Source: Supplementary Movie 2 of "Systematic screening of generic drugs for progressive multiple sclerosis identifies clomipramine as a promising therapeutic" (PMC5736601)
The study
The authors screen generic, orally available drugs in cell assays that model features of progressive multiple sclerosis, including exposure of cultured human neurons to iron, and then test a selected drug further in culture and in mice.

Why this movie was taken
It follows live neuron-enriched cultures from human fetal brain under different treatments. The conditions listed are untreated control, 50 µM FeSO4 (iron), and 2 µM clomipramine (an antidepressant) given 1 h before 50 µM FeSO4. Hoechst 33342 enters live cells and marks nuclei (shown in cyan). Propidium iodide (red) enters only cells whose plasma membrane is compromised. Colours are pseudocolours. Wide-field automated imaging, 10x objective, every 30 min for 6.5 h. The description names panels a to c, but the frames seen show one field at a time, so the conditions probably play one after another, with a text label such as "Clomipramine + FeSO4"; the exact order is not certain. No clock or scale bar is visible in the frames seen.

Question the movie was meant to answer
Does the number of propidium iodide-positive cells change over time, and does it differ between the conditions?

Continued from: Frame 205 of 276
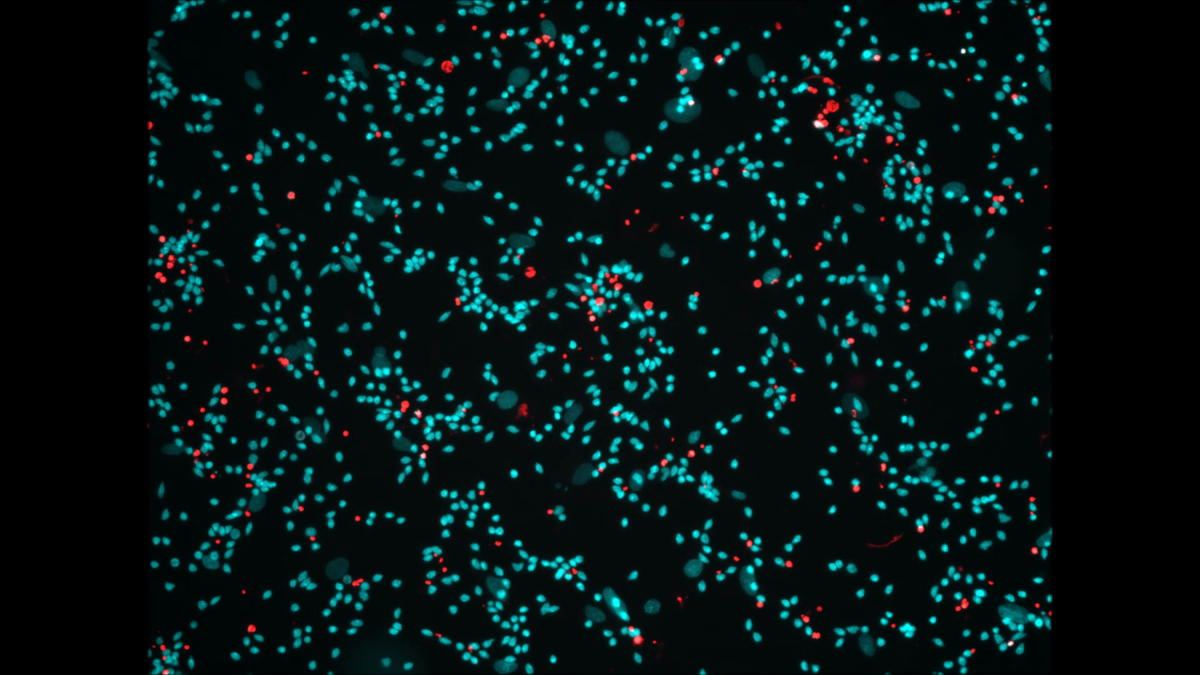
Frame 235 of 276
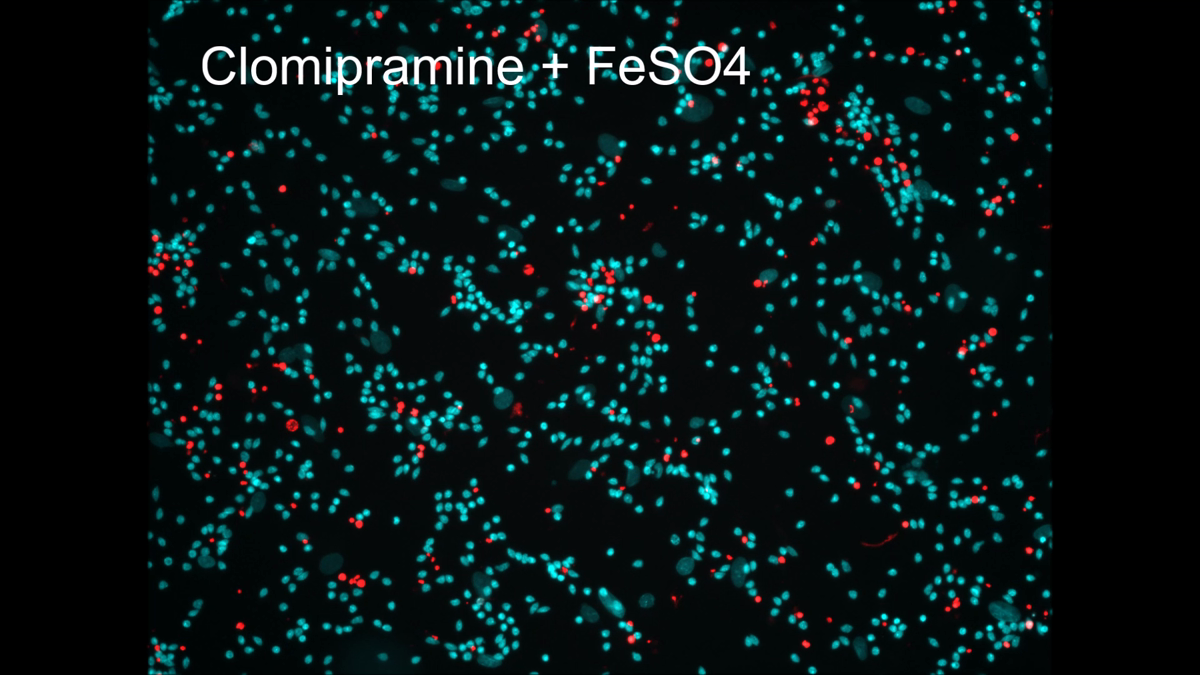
Neurons pretreated with clomipramine are mostly keeping their membranes sealed despite iron, as the label now confirms. They are not spared entirely: propidium iodide enters a scatter of new nuclei, including one below the central cluster early on, several along the upper-right cluster, and isolated cells right of centre and near the right edge later. At a similar point in its sequence, iron alone was already adding deaths one after another, but its steep wave came afterwards. Protection is therefore plausible but unproven.

In the lower left, a nucleus that began as a pale Hoechst ring becomes propidium iodide-positive early on. This again places rim formation before leakage in one cell, while most neighbours stay filled and oval.

The upper-right cluster draws from an open ring into a compact column while many of its cells remain sealed. Active adhesion and process tension could do this, though loss of anchorage around its dying members could too. Large, probably astrocytic nuclei still mostly exclude the dye.

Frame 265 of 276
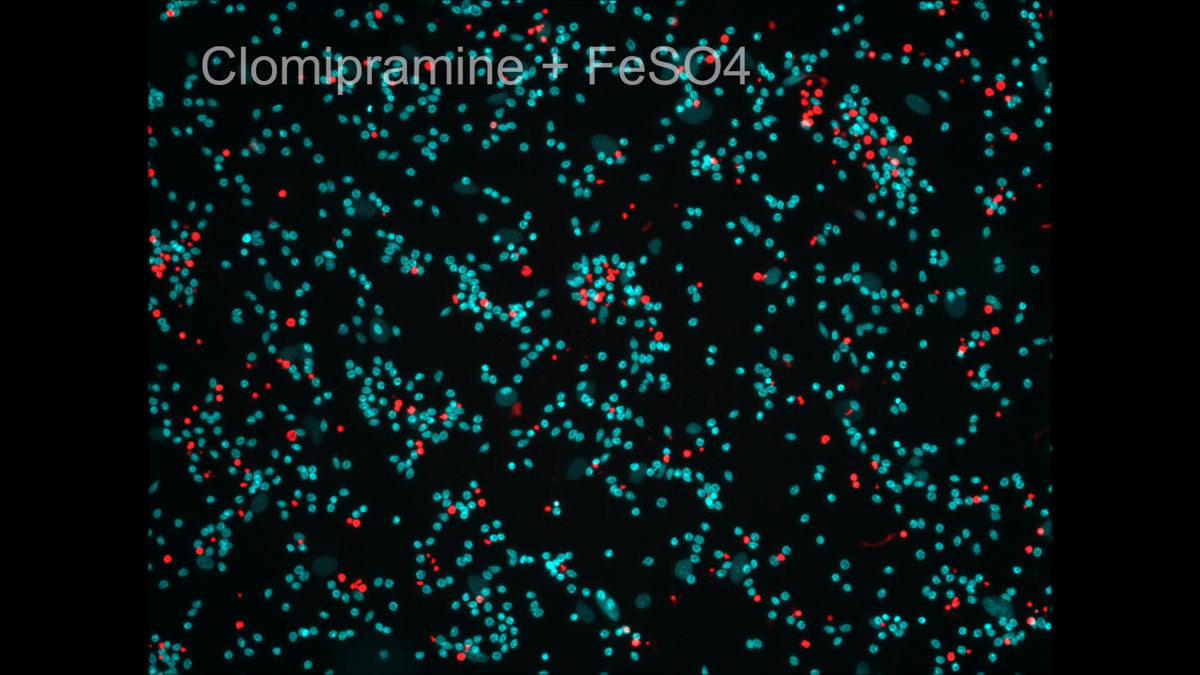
Clomipramine-pretreated neurons are largely holding their membranes closed through the stretch when iron alone produced its wave of death. About 23 sealed cells fail here in 2.5 h, against about 156 in the iron-only field over the same steps and at most 17 in the control. Scattered nuclei still gain propidium iodide, including several in the upper-right cluster, a few near the upper-right edge and others at lower left, but most cells exclude it. The central cluster keeps its dead cells without filling, and death has not swept the upper-right cluster. This is the strongest evidence so far for protection. Perhaps the drug keeps lipid oxidation from amplifying or passing between neighbours, but propidium iodide reports only the membrane, so the step it blocks is unknown. It remains one field per condition, with a healthier start and perhaps more astrocytes here.

Sealed nuclei across the culture round up and develop bright Hoechst rims in the later half, yet few leak. The rims appear at about the same point of the record in all three conditions, including those with few deaths, so shared imaging stress or focus drift probably causes most of them. Large, probably astrocytic nuclei remain mostly negative.

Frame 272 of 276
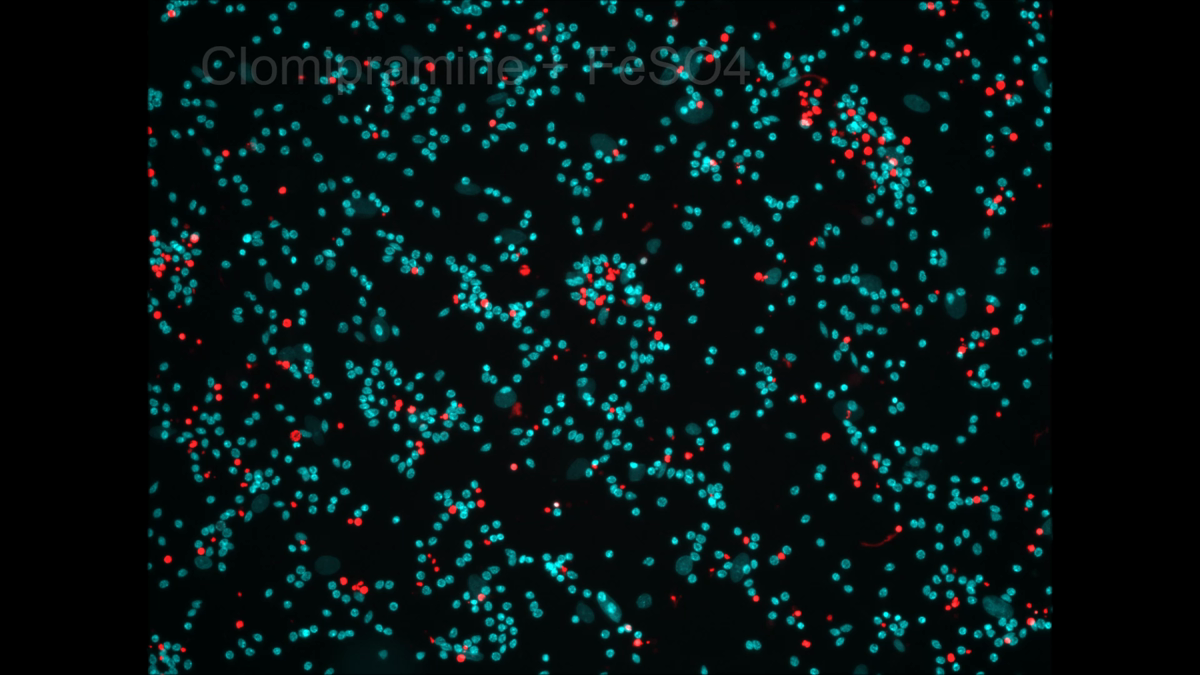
Clomipramine-pretreated neurons reach the end of their iron exposure still losing only single cells, with no late surge like the one under iron alone. After several unchanged frames, a few nuclei change together, probably marking one new acquisition. An isolated small nucleus in the gap below the central cluster, Hoechst-only before, becomes propidium iodide-positive, and a pale mixed nucleus appears at that cluster's upper-right edge. A mixed nucleus near the upper left now shows mainly propidium iodide, again consistent with continued loading after leakage.

One positive nucleus in the left-edge cluster instead becomes paler and more mixed. Membrane repair would not readily clear dye from DNA, so overlap with a shifted neighbour is likelier; I should therefore not read every mixed nucleus as newly leaking.

The large clusters remain mostly sealed, and most large, probably astrocytic nuclei still exclude dye. This strengthens the case that clomipramine prevents or delays membrane failure, but sealed neurons may still be injured.

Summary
Cultured human fetal neurons stay alive while ATP, ferritin and antioxidants keep their membranes sealed. Excess ferrous iron probably generates radicals that oxidise membrane lipids until the membrane fails and propidium iodide reaches the DNA, a late step. Three separate cultures play in turn, each as twelve images held for six frames; at 30 min apart these span 5.5 h of the stated 6.5 h, so the hours here count from each culture's first image. Untreated neurons (frames 61 to 132) die slowly and singly, a few per image, and most are sealed at the end. Iron-treated neurons (133 to 204) lose cells steadily by frame 163 (2.5 h), then ever faster to a peak of about 44 new deaths per 30 min at frame 187 (4.5 h), easing to about 21 by frame 199. In the upper-left region, positive nuclei come to outnumber sealed ones. Clomipramine-pretreated neurons (205 to 276) lose about five cells per image throughout, with no wave. Clomipramine therefore probably prevents or delays membrane failure, by a mechanism this movie cannot show.

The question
Yes, to both parts. The propidium iodide-positive share of labelled nuclei rises from about 13 to 15% in the control, 18 to 40% with iron alone, and 10 to 16% with clomipramine plus iron. Following sealed nuclei, which allows for the unequal starts, at most about 3% fail in the control, 26% with iron and 6% with clomipramine plus iron. The difference between iron alone and the other two is clear; the drug field still seems to lose somewhat more than the control, so protection may be incomplete. The answer is partial: one field per condition, automated counts that miss or merge some overlapping nuclei, more dead cells at the start in the iron field, and perhaps more astrocytes in the clomipramine field. There is no clomipramine-only culture. Sealed cells may still be injured, and death may only be delayed: in the paper's 12-h companion movie, iron alone again raises positive counts early, but even untreated neurons begin dying quickly after about 8 h.

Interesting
First, iron-treated neighbours die together about twice as often as local cell density predicts, notably in the compact left cluster, which fills from one side. Damage could spread between cells, but groups a few cells wide take an hour or more, slower than the ferroptotic waves described in a human cell line (about 5.5 µm per minute, PMC11639682), so shared local conditions are as likely. Confidence in the clustering is moderate, in the cause low; test with faster imaging, a lipid-peroxidation reporter, and ferrostatin-1 or deferoxamine.

Second, most large, faint nuclei exclude propidium iodide while small nuclei die; dye over them is compact, as from overlying dead cells. If these are astrocytes, they may resist iron through glutathione and ferritin, and their number might influence neuronal survival. The sparing is fairly clear in a small sample, the identity only probable; test with GFAP and neuronal staining, and with defined astrocyte ratios.

Third, sealed nuclei change from filled ovals to rounder, rimmed forms from about 3 to 4 h in all three conditions, whether or not many cells die. Shared stress could reorganise chromatin, although focus drift could mimic the rims. I am confident it occurs, not why. It predicts death weakly at best: in iron, 61% of cells about to leak were more rimmed than the typical sealed cell, against 50% by chance, with no such excess in the other two. Test with focal stacks, reduced illumination and unimaged parallel wells.

